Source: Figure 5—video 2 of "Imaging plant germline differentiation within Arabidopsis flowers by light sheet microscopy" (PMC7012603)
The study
The authors develop light sheet microscopy of living Arabidopsis thaliana flowers. Floral buds are detached, sepals are removed to expose the anthers, and the bud is embedded in agarose medium in a capillary and imaged with a 10x objective.

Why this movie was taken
It is one of the examples testing whether the method can follow events inside single cells. It films tapetum cells, the innermost cell layer around the germ cells in an anther locule. Arabidopsis tapetum cells have two nuclei and usually become further polyploid, by a mechanism that was not known. The plants express HTA10:RFP, a tagged histone H2A that marks chromatin in nuclei throughout the flower; no mutant or treatment is mentioned. Single greyscale panel, brighter means more HTA10:RFP signal. Nothing in the frame marks which nuclei belong to the tapetum. One image every 60 s; the printed clock runs from 0 to about 249 min. Scale bar 10 µm.

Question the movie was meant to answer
What do the chromatin and nuclei of tapetum cells do over these hours, and do different cells do it at the same time?

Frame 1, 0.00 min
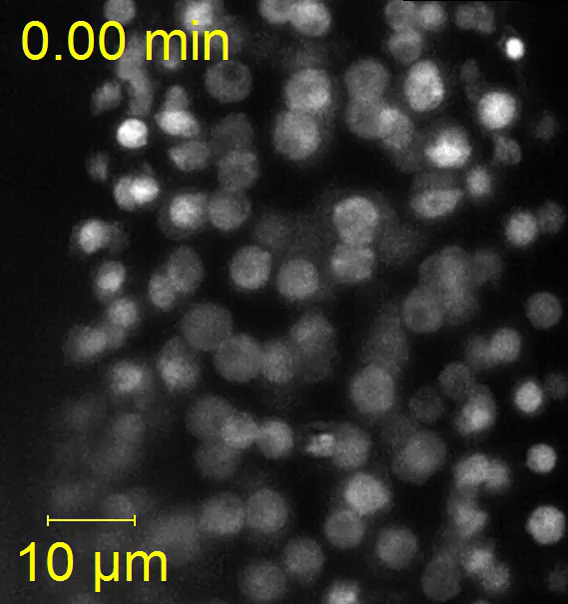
The tapetum is the secretory cell layer that lines each anther locule and feeds the developing germ cells, later supplying enzymes and pollen-wall material. In Arabidopsis its cells become binucleate when mitosis runs without cytokinesis, and their nuclei then usually gain further DNA. That second gain could come from endoreduplication, in which DNA is copied inside an intact nucleus, or from another mitosis whose chromosome sets end up together in shared nuclei. HTA10:RFP, a histone H2A built into nucleosomes, can separate these routes: mitosis should condense the chromatin into compact figures and disperse HTA10:RFP from unbound pools, whereas endoreduplication should leave nuclei round and merely larger.

At the start, most nuclei are in interphase, with rounded outlines and diffuse, finely mottled chromatin. Many of the larger ones, about 5 µm across, lie as touching or closely spaced pairs in the middle of the field, which is what binucleate tapetum cells should look like, though neighbouring or overlapping cells could also pair up. The smaller, brighter nuclei along the flanks probably belong to outer anther wall layers. One small, bright, irregular body below the centre suggests condensed chromatin, possibly a mitotic figure, but a single frame cannot settle that. No paired nuclei in the enlarged region are clearly condensed yet.

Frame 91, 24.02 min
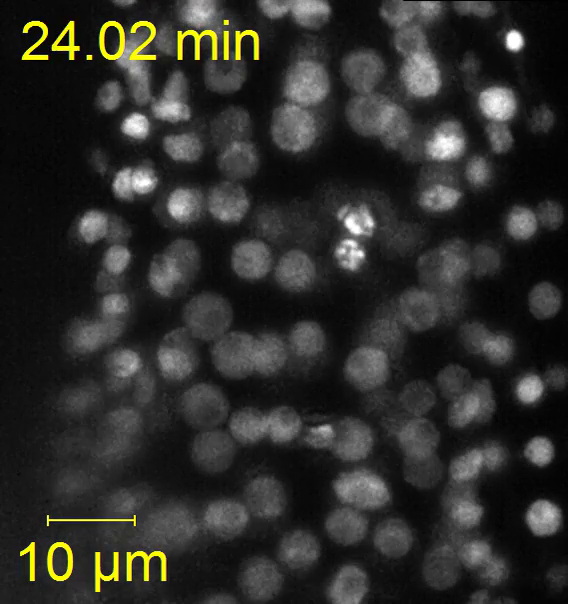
One binucleate cell near the centre has entered mitosis, with both nuclei condensing their chromatin together. The touching pair kept smooth, rounded interphase outlines until about 16 min, was visibly brighter and clumpier by 20 min, and by 24 min each nucleus had become a cluster of bright, separate clumps, shrinking from about 5 µm to 4 µm. This looks like late prophase or prometaphase. The nuclear envelopes may already have broken down, but they are not labelled. Such synchrony would be expected if the two nuclei share a cytoplasm, where active mitotic CDK–cyclin reaches both, supporting the view that they belong to one tapetum cell. Endoreduplication alone would not produce these figures, so this cell is taking a mitotic route, though its outcome is still open.

Neighbouring pairs remain in interphase, so entry is not synchronised across cells. The irregular bright body noted earlier has not progressed in 24 min, making an ordinary mitotic figure less likely; a compressed or degenerating nucleus is possible.

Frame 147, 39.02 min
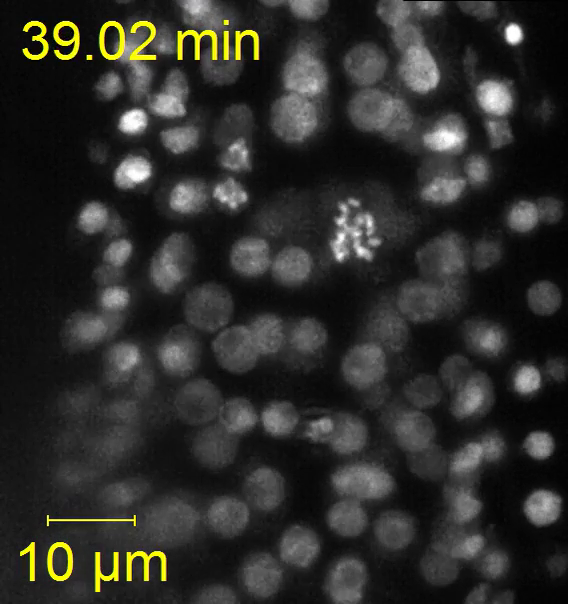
The first dividing cell has merged the chromosomes of its two nuclei into one mitotic figure. The two clusters met by about 26 min and were indistinguishable by 29 min. Since then the cell has held a single field of separate condensed chromosomes, now roughly 6 by 7.5 µm, without separating them. Such mixing requires that the nuclear envelopes have broken down, and it confirms that the nuclei share a cytoplasm. The faint haze beside the figure was just as bright before the chromosomes condensed, so it probably comes from out-of-focus nuclei rather than from released HTA10:RFP. A common spindle is probably gathering both sets in prometaphase or metaphase, although microtubules are unlabelled. If the sets segregate together, each daughter nucleus would inherit more DNA, giving polyploidy through mitosis.

A second pair, nearer the flank, condensed together between about 36 and 39 min, still as two clusters. It trails the first cell by roughly 15 min, so synchrony holds within cells but not between them. Most other pairs remain in interphase.

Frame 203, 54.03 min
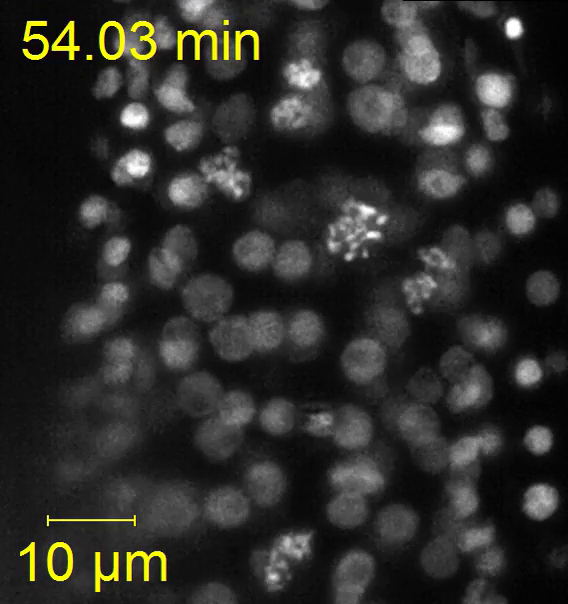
Mitotic entry is spreading through the tapetum cell by cell, and each dividing cell so far takes the same route of paired condensation, with chromosome sets then merging in at least two. The second cell's two clusters joined by about 44 min, within roughly 5–8 min of condensing, and now form one irregular chromosome mass. Three more pairs have condensed: one at the lower end from about 46–49 min, its clusters now touching; one right of centre by 51 min; and one near the top only between 51 and 54 min. Partners again condense nearly together while other pairs stay in interphase, which suggests that each shared cytoplasm makes its own entry decision.

The first cell has kept its merged chromosomes for about 25 min, shifting and reorienting but neither separating nor forming a tight plate. This weakens my idea of efficient gathering on a common spindle, although a plate seen face-on could look similar. Spindle-checkpoint delay while doubled sets attach, or mitosis without segregation, are both possible.

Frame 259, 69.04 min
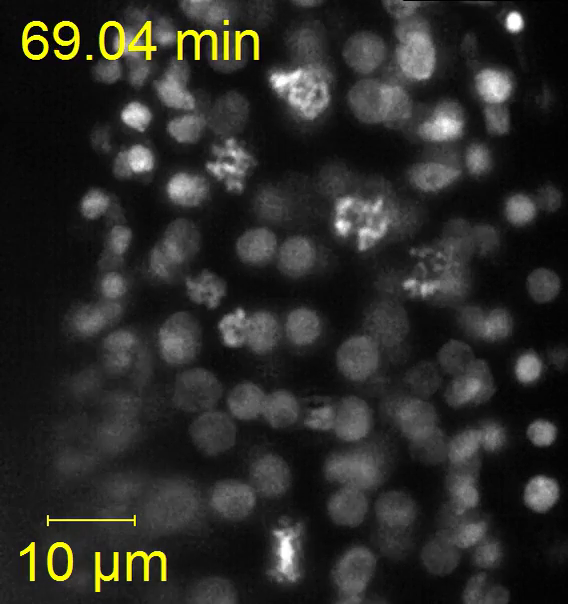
The first tapetum cell is starting to segregate its pooled chromosomes, while the cell at the lower end has brought both of its sets onto one metaphase plate. In the first cell, about 40 min after merging, a dark gap opened in the chromosome field from 66–67 min and now runs between two masses still linked at one side, as in early anaphase. The second cell's band loosened into a broader cluster between 67 and 69 min, probably also anaphase onset.

The lower cell's clusters drew together from about 61 min and by 69 min formed a single bright bar, roughly 7 µm long, seen edge-on, about 20 min after condensation. One plate implies one common, probably bipolar spindle, restoring the idea I weakened last time. The top pair merged by about 61 min, and the pair right of centre by about 64 min, so merging has now occurred in all five early cells.

Left of centre, two nuclei about 5 µm apart condensed together between roughly 64 and 69 min, while a nucleus touching one of them stayed in interphase. Shared timing therefore identifies partners better than contact does.

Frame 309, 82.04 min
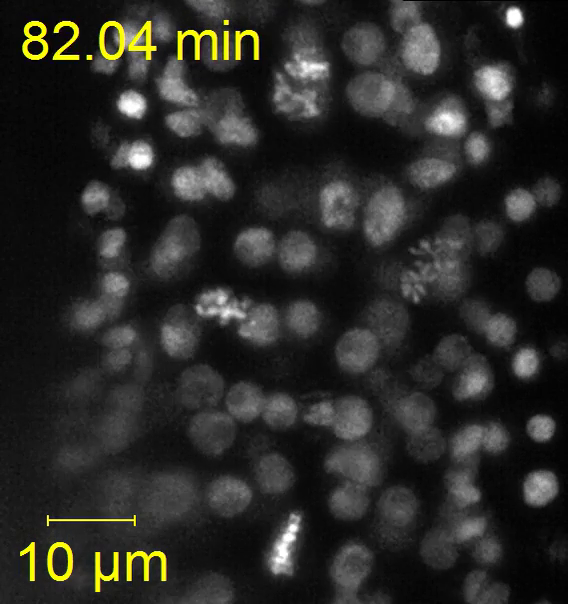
The first two tapetum cells have now segregated their pooled chromosomes into two groups each, so in these cells mitosis without segregation is ruled out. Both had two distinct groups by 71 min, despite entering mitosis about 15 min apart, so time in mitosis differs between cells. By 82 min, their chromatin is smoother and dimmer, and the groups are rounding into nuclei about 6 µm apart, consistent with telophase and envelope reassembly. Two nuclei have thus passed through one shared division to become two again. If segregation was equal, each inherits about twice the chromosome complement, leaving the cell binucleate but more polyploid. DNA content and any new wall are unlabelled.

The top cell entered anaphase between 80 and 82 min. The lower cell keeps its plate, probably awaiting checkpoint release, and the cell right of centre remains condensed without clear segregation. The left-of-centre pair merged by about 76 min, repeating the route despite its initial separation.

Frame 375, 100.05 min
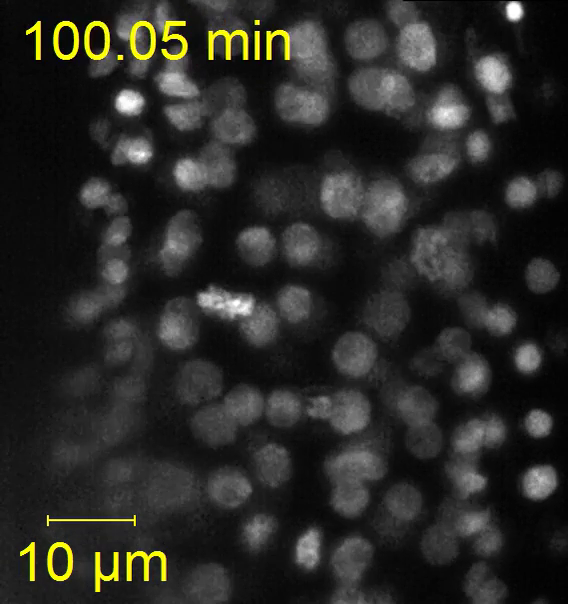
The lower tapetum cell has passed the metaphase checkpoint and segregated its pooled chromosomes. Its plate persisted until 85 min, about 40 min after condensation began, then opened into chromosome clusters by 88 min, when cohesin had presumably been cleaved. Two compact groups were clear by 94 min and now lie about 6 µm apart. Alignment and waiting thus took far longer than separation. This supports shared bipolar division and checkpoint delay rather than failed segregation.

In the top cell, the anaphase groups became smooth by about 90–94 min and now resemble two large interphase nuclei, the lower one slightly lobed, so nuclear re-formation takes only 10–15 min. The left-of-centre cell gathered its merged chromosomes into a bar about 6.5 µm long by 100 min, probably a metaphase plate, roughly 30 min after condensation.

The cell right of centre lost its distinct chromosomes between 94 and 100 min, leaving a mottled, rounded mass. It is probably leaving mitosis after separating along the viewing axis, but exit without segregation or a focus shift remains possible.

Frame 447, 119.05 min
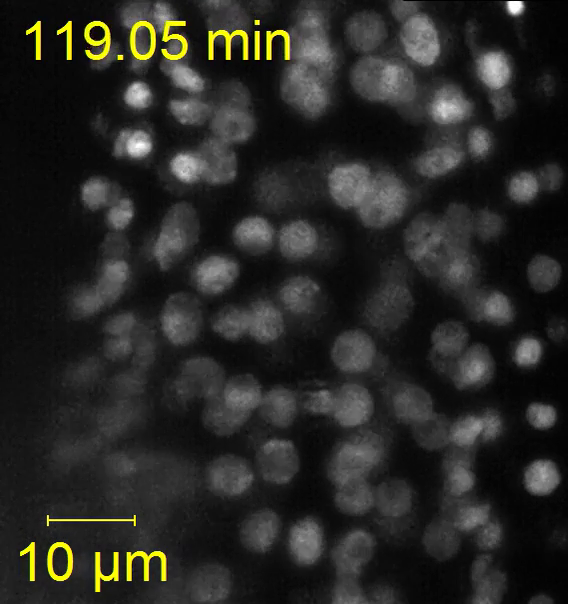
The left-of-centre tapetum cell has now sent its pooled chromosomes to two poles, leaving two nuclei after the original two shared a single mitosis. Its plate broke into separate chromosome clusters at 103 min, about 35–40 min after condensation. By 106–109 min, these had resolved into two groups on either side of the old plate, as a bipolar spindle would place them. By 119 min both are smoother, about 6 µm apart. The lower one touches a bystander nucleus that stayed in interphase throughout, again showing that contact does not identify partners.

The first cell's daughters have meanwhile closed up, from about 6 µm between centres at 95 min to little more than 4 µm by 107 min, and their outlines now touch or overlap. A finished wall between them is therefore unlikely, though overlap in depth could look similar. The lower cell's groups have also rounded into finely mottled nuclei, probably after envelope re-formation. The cell right of centre now shows overlapping, lobed nuclear outlines, consistent with mitotic exit, but its segregation remains unresolved.

No pair is clearly condensed now, although many remain in interphase. This lull could mean that they have yet to enter, or that some had divided before filming began.

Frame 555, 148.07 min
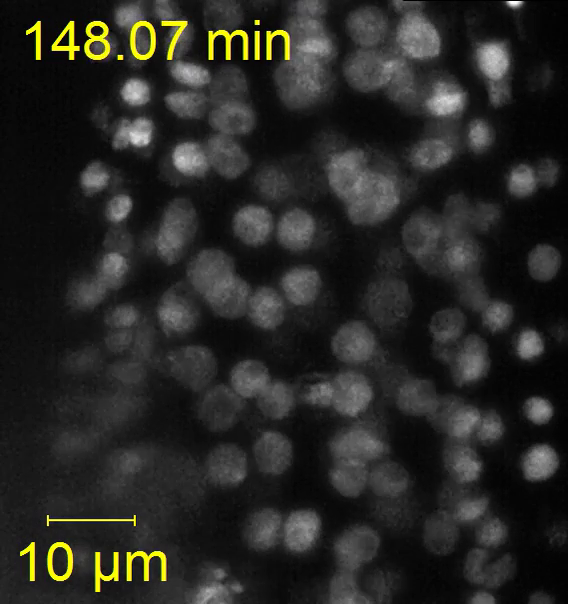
The left-of-centre tapetum cell has finished rebuilding its two nuclei and brought them back together. At 119 min its daughters were still compact and about 6 µm apart. By 124–128 min the upper one had swollen and dimmed while the lower one rounded up beside it, and by 148 min they touch as a smooth, finely mottled pair, each about 5–6 µm across. The dimming fits chromatin spreading through a larger nucleus rather than loss of histone. The lower cell's daughters have done the same more slowly, closing from about 6 µm at 107 min to about 4 µm now, so re-approach after the shared division recurs from cell to cell. It probably combines nuclear growth with disassembly of the spindle or phragmoplast between them, or cytoskeletal pulling. Such close contact makes a complete wall between them unlikely, favouring a binucleate outcome, though overlap in depth remains possible.

The lull in entry has ended: at the lower edge, a diffuse nucleus brightened from about 128–133 min and is now a cluster of separate condensed clumps, over 100 min after the first cell entered. Its partner is not distinguishable at the cropped edge. Most other pairs remain in interphase.

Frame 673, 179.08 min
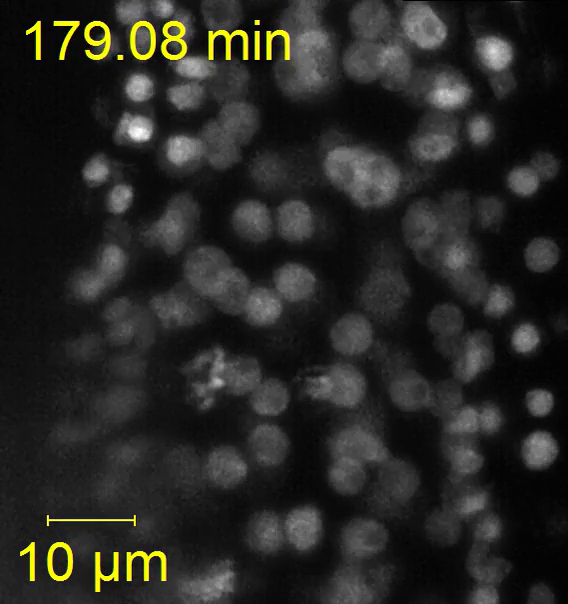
Another binucleate tapetum cell, just below the rebuilt left-of-centre pair, has entered mitosis and pooled its chromosomes. Its two nuclei were diffuse at 148 min and about 6 µm apart. Both were contracted and brighter by 153 min and had become open clusters of separate chromosomes by 158 min. The clusters met by about 163 min, forming one field by 168 min. Pooling within about 10 min of visible condensation suggests prompt envelope breakdown and capture by a common spindle. By 179 min chromosomes are concentrating into an irregular band, probably congression, without anaphase. The touching neighbour pair stays in interphase, so entry remains a cell-by-cell decision.

The lower-edge cell's clumps tightened from about 168 min into an oblique band roughly 6 µm long, probably a plate, over 45 min after brightening began; slow alignment or checkpoint delay would explain this.

The rebuilt left-of-centre nuclei remain smooth and in contact, which further supports a binucleate outcome.

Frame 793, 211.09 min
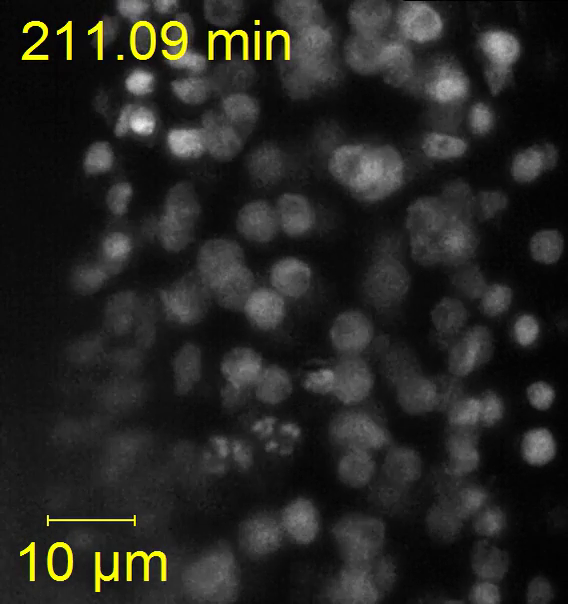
The tapetum cell below the rebuilt left-of-centre pair has completed its shared division. Its pooled chromosomes tightened into a plate about 6–7 µm long by 190 min, split into two facing rows of clusters by 195 min, and lay mostly in two groups by 200 min. Anaphase thus began about 40 min after condensation, as in several earlier cells, with abrupt separation after slow alignment. Small dim chromatin patches stayed in the gap until about 203 min; they may be lagging chromosomes catching up with their groups, which pooling two sets could make more likely, or material above or below the focal plane. By 211 min one daughter is a smooth, elongated body, probably decondensing; the other, first seen as a slim rod, partly overlaps the neighbouring interphase pair.

That cell's neighbour toward the lower end is now entering mitosis: its two diffuse nuclei condensed together between 200 and 206 min, and by 211 min both are open clusters of clumps, still unmerged. Entry thus remains synchronous within cells but staggered across the layer by more than 180 min.

The lower-edge cell lost its condensed band gradually, smoothing from about 187–190 min and fading to a large diffuse body by about 205 min. Mitotic exit is likely, but segregation was not resolved at the cropped edge.

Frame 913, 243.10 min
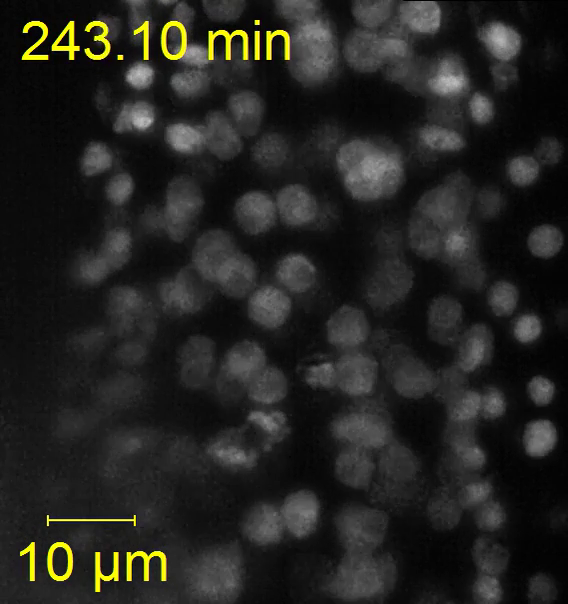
The last-entering tapetum cell, near the lower end, has completed the same shared division as its predecessors. Its two chromosome clusters pooled by 216 min, about 10–15 min after condensing, then gathered into a compact band about 6 µm long by 232 min, probably a metaphase plate. By 238 min the band had opened around a dark gap, and by 243 min two irregular groups lie about 5–6 µm apart, in late anaphase or early telophase, still bright and clumpy. Anaphase thus began about 30–35 min after condensation, perhaps because its chromosomes attached with little checkpoint delay.

In the cell that divided before it, both daughters have broadened into dim, smooth nuclei, one of them tucked against the neighbouring interphase pair, as expected if chromatin decondenses inside growing envelopes.

No further pair visibly condenses. This cell's anaphase comes more than 160 min after the first cells', so staggered timing reaches through segregation as well as entry. The irregular bright body below centre has still not divided, further weakening a mitotic explanation.

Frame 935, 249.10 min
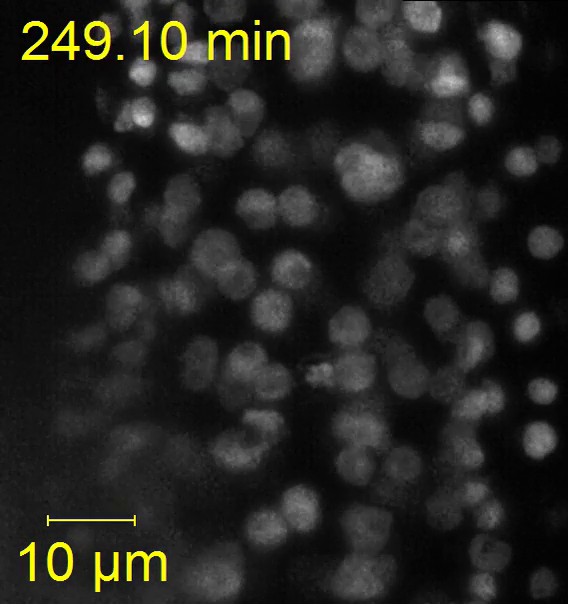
The last-dividing tapetum cell is leaving mitosis: its two chromosome groups have stayed apart while losing their separate bright clumps. By 249 min each is a dimmer, smoother, still elongated body, about 11 min after the plate opened. This fits telophase, when falling CDK activity lets chromatin decondense and envelopes probably re-form. The daughters have not yet rounded into interphase nuclei, and no other pair visibly condenses.

Of nine cells seen condensing, seven clearly pooled the chromosomes of two nuclei and segregated them into two groups; the cell right of centre and the lower-edge cell remain unresolved. Anaphase took minutes, after roughly 30–40 min of condensation and alignment in most timed cells. Entry was shared within a cell but staggered by about three hours between cells. In these cells, polyploidy probably arises through a shared mitosis, giving two nuclei with doubled chromosome sets. DNA content was not measured, and endoreduplication in pairs that stayed in interphase cannot be excluded.

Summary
The tapetum, the layer that nourishes developing germ cells, has binucleate cells, and several of them go through one mitosis shared by both nuclei. HTA10:RFP shows a pair of diffuse interphase nuclei condensing together and their chromosomes then merging into one field, usually within about 5–15 min. In several cells the field tightens into a single plate, then splits into two groups that decondense into two nuclei. The first cell condensed at 20–24 min, merged by 29 min, began to separate at 66–67 min and held two distinct groups by 71 min. Others entered between about 36 and 69 min. After a lull, more entered from about 128, 153 and 200–206 min, and the last was in anaphase by 238 min and in telophase at 249 min. Of nine condensing cells, seven clearly followed this route and two stayed unresolved. In at least three, the daughter nuclei then drew back together. A common bipolar spindle and simultaneous CDK activation in a shared cytoplasm probably explain the route, but neither was labelled. Many pairs stayed in interphase.

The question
The movie answers this partly, though the chromatin sequence itself is clear. Both nuclei condense together, pool their chromosomes and segregate them into two new nuclei. At 54 min a merged field and still-separate condensed pairs coexist; at 100 min one cell has a plate while another has separated groups; at 179 min a late cell is congressing, and at 249 min the last is leaving mitosis. Partner nuclei act together, but cells do not: entry was staggered by about three hours. Shared mitosis can therefore raise ploidy while keeping two nuclei. DNA content, cell borders and tapetum identity were not marked, so doubled ploidy is inferred, and endoreduplication in undivided pairs remains possible.

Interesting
1. Daughter nuclei often move back together. The first cell's daughters went from about 6 µm between centres at 95 min to little more than 4 µm by 107 min, and their outlines overlap from then on. The left-of-centre daughters, about 6 µm apart at 119 min, touched by 128 min, and the lower cell's closed from about 6 to 4 µm between 107 and 148 min. No wall may form between them, or the nuclei could even fuse. I am confident of the approach, not of fusion. Membrane, envelope and microtubule markers in 3D would test this.

2. Time in mitosis varies. The first cell took about 45 min from condensation to anaphase, the last 30–35 min and the top cell just under 30 min. Attaching two chromosome sets to one spindle may prolong checkpoint arrest, and one late cell kept small chromatin patches between its separating groups for several minutes, possibly lagging chromosomes. I am fairly sure of the difference and unsure of the cause. Imaging kinetochores and spindles, and comparing checkpoint mutants, would help.

3. Nuclei touching a dividing cell can stay in interphase, as at 100 and 179 min. Entry may depend on each cell's own cyclin level or G2 timing rather than a signal from neighbours. This is fairly well supported for the visible cells; a CDK or cyclin reporter with membrane labelling could test it.

